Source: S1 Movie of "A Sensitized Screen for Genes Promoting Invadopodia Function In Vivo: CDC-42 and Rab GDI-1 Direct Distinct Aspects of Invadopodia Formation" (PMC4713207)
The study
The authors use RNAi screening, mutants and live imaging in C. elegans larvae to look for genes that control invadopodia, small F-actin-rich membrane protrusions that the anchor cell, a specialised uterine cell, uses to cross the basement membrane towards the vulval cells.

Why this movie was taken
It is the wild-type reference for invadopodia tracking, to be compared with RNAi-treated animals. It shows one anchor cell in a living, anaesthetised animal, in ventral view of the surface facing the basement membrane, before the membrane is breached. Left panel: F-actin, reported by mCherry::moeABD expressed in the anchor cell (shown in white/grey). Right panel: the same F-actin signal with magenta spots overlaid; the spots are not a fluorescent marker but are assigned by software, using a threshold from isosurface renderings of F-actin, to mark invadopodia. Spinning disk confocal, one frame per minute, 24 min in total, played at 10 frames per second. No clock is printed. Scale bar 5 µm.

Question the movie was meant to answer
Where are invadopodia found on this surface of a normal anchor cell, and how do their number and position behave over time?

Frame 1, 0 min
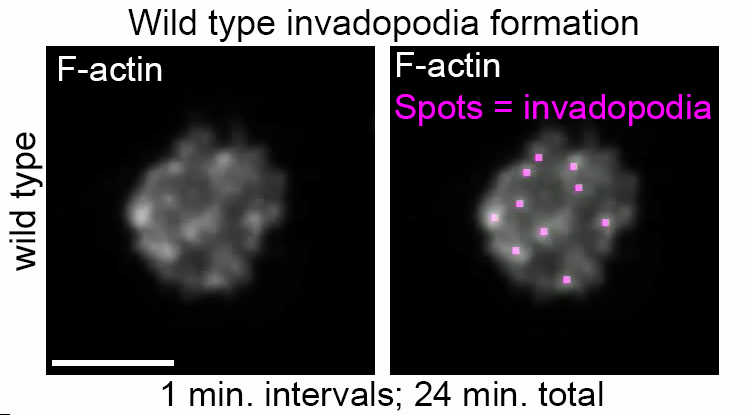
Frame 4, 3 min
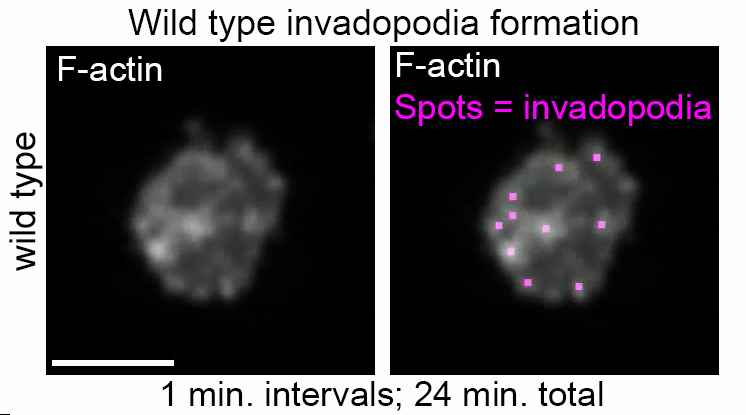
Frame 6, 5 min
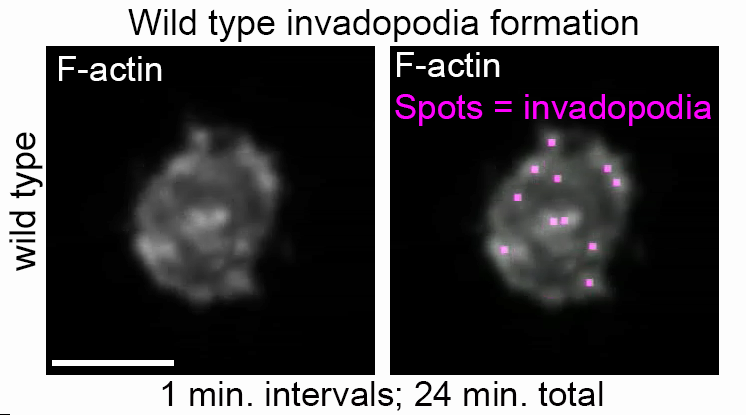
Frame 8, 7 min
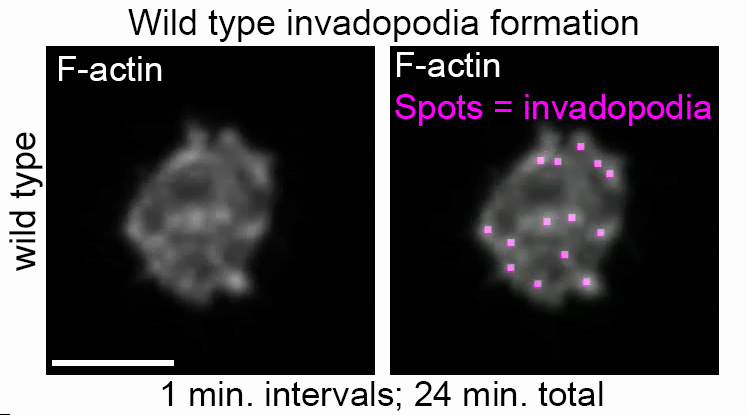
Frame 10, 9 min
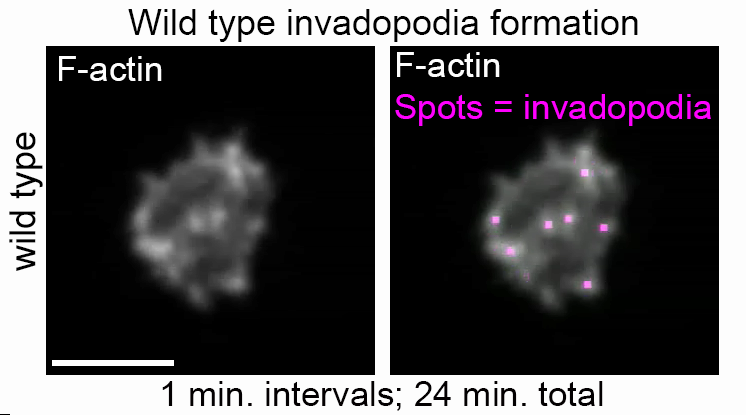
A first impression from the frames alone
The dominant site hardly moves, and the cell edge seems to come to it. Spots are scored near this place from 0 min in most frames, with a gap or displaced spots around 5-6 min. Its drift over the movie is well under the cell radius, roughly 1 µm or less. Early on it lies about 1 µm inside the rim. By about 14-16 min the neighbouring rim has drawn in and the site sits at the margin. It then outgrows every other site, saturates the display at 20 min and becomes a ridge by 24 min. A long-prepared, membrane-anchored place may therefore be the one that wins, rather than a new site forming at the edge. Its marginal position would then follow from edge retraction and not from a rim preference. Site identity across the 5-6 min gap is inferred.

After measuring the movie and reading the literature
Edge retreats, but the winning spot wasn't pre-marked
In the one normal worm cell filmed, the right-hand edge drew in by about 0.6-0.8 µm and a bright actin focus then grew beside it, but the exact place where it grew had been dimmer than most of the cell for the first 12 frames, so the film does not show that a fixed, long-prepared site wins.

Some things cannot be tested here: anchoring, invadopodium identity and breach all need a membrane or laminin marker, raw stacks and later frames. There is one wild-type cell and no second wild-type ventral film.

The claim was that the actin focus that comes to dominate this anchor cell sat at one prepared place from the start, and that the cell edge came to it.

The edge part is seen. The right side draws in by up to about 0.8 µm. Averaged over the sectors facing the focus it is 0.64 µm at three thresholds, the strongest retreat of 24 directions, with no change opposite. Most of it is over by 9-11 min. Tilt or curved edges in projection could contribute; Fig 5A shows corner-bright actin in side view.

The late focus is also seen: brightest from frame 18 and saturated at 20 min.

The fixed-place part is not supported. A recurrent early focus exists near (250,220), more often scored than chance within 0.5 µm (98th percentile). But the winner grows about 0.7 µm away, where actin ranked at the 14th-24th percentile of the cell over the first 12 frames at every setting tried, with no spots within 0.5 µm. Within 1 µm almost any point has a spot in 71% of early frames, which is why stills suggest one site. Other persistent places were brighter early and did not win.

The measurement can find prepared places: in 3 of 3 RNAi films the late-bright place ranked at the 91st-100th percentile early. In one of them, cdc-42 RNAi, the edge also retreated most towards that place, the pattern the reader proposed. In lin-3 it did not, and gdi-1 was unstable. This speaks against a general rejection of the idea, so I restrict my conclusion to the wild-type cell.

Other evidence against my reading: a nearest-peak chain runs from frame 18 to 7, the longest of 14, though weakly specific. A 15° turn would bring the early site near the winner and helps three of five sites, but hurts two, and image content supports at most about 5°. A moving focus (about 30%) or a rotated fixed one (about 10%) remains possible.

The paper reports number, size, rate and lifetime and, in all figures linked to this movie, neither site history nor edge movement. The nearest opened papers describe one later netrin-directed protrusion. The two closest by title could not be opened.

Conclusion: in 1 of 1 wild-type cell, edge retreat was followed by focus growth beside it. No cause is shown, and a long-prepared, anchored winner is not supported.

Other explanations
1. One moving, long-lived focus (about 30%). For: the chain f7-f22; its steps during f8-12 follow the rim (r=0.80, 5 steps, p=0.10; suggestive only). Against: gap at f6, large steps, crowded field; over all frames focus x against rim x gives r=0.40, p=0.06. It would be long-lived but not anchored.
2. A truly fixed place, with cell motion explaining the 0.7 µm offset (about 10%). For: a rigid fit of the outline improves with a 15° turn, mapping (250,220) to about (244-246,208-210); with that turn late spot agreement rises from 0 to 44% for this site, and also rises at the centre (11→22%) and upper left (11→33%). Against: agreement falls at lower left (56→11%) and lower right (56→33%); image correlation prefers only -2.5 to 5°; the outline changes shape. Mixed site results, so not excluded. Translation does not help: the centroid moves slightly the other way in y.
3. Apparent retreat or rim brightness from tilt, focus or curved-up edges in projection (about 25% that it explains most of the retreat). For: the left side becomes a dim wedge late; Fig 5A shows wild-type F-actin bright at the corners of the invasive membrane in side view. Against: the opposite edge stays put and mean intensity is flat, 77-80.
4. Start of the invasive protrusion or early breach: possible, untestable here.
5. Chance recurrence: rejected for (250,220) at 0.5 µm (98th percentile), not at 0.75 or 1 µm (87th and 69th percentile).
Rival 3 concerns the retreat, so it is not exclusive of the others.

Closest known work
Nearest opened: PMC4713207 (source): same movie and same foci; gives turnover, lifetimes, multiple breaches and a later single protrusion directed by UNC-40. Left as new: only that, in one cell, the edge narrowed before a dominant focus grew beside it.
PMC7815685 (passages opened): netrin/UNC-40-directed lysosome exocytosis gives a single protrusion. No edge or site history in the passages read.
PMC4771172 (passages opened): netrin signalling acts at the breach site and drives one large protrusion. Same gap.
PMC3678161 (Hagedorn 2013) and PMC3971745 (Hagedorn 2014) look closest by title but are not in the open collection, so whether they report site persistence is unchecked and newness is limited accordingly.

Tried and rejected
My first draft said no RNAi film showed a bright place beside a retreating edge; a check shows the cdc-42 film does (sector retreat -0.43 to -0.55 µm, strongest of 24 directions), so that was corrected. First overlay offset (349,0) was at the edge of the search range; re-registered to (352,2). Pale magenta on the saturated focus can be missed by my spot detector, so late spot fractions at the winner are underestimates; brightness was used for late dominance. Overlay registration for cdc-42 and lin-3 was poor (residual about 6, at the search limit), so spot recurrence there is not used; brightness ranks do not depend on it. gdi-1 early rank depends on threshold (0.91-0.98) and its edge result changes sign. The chain test cannot settle identity.

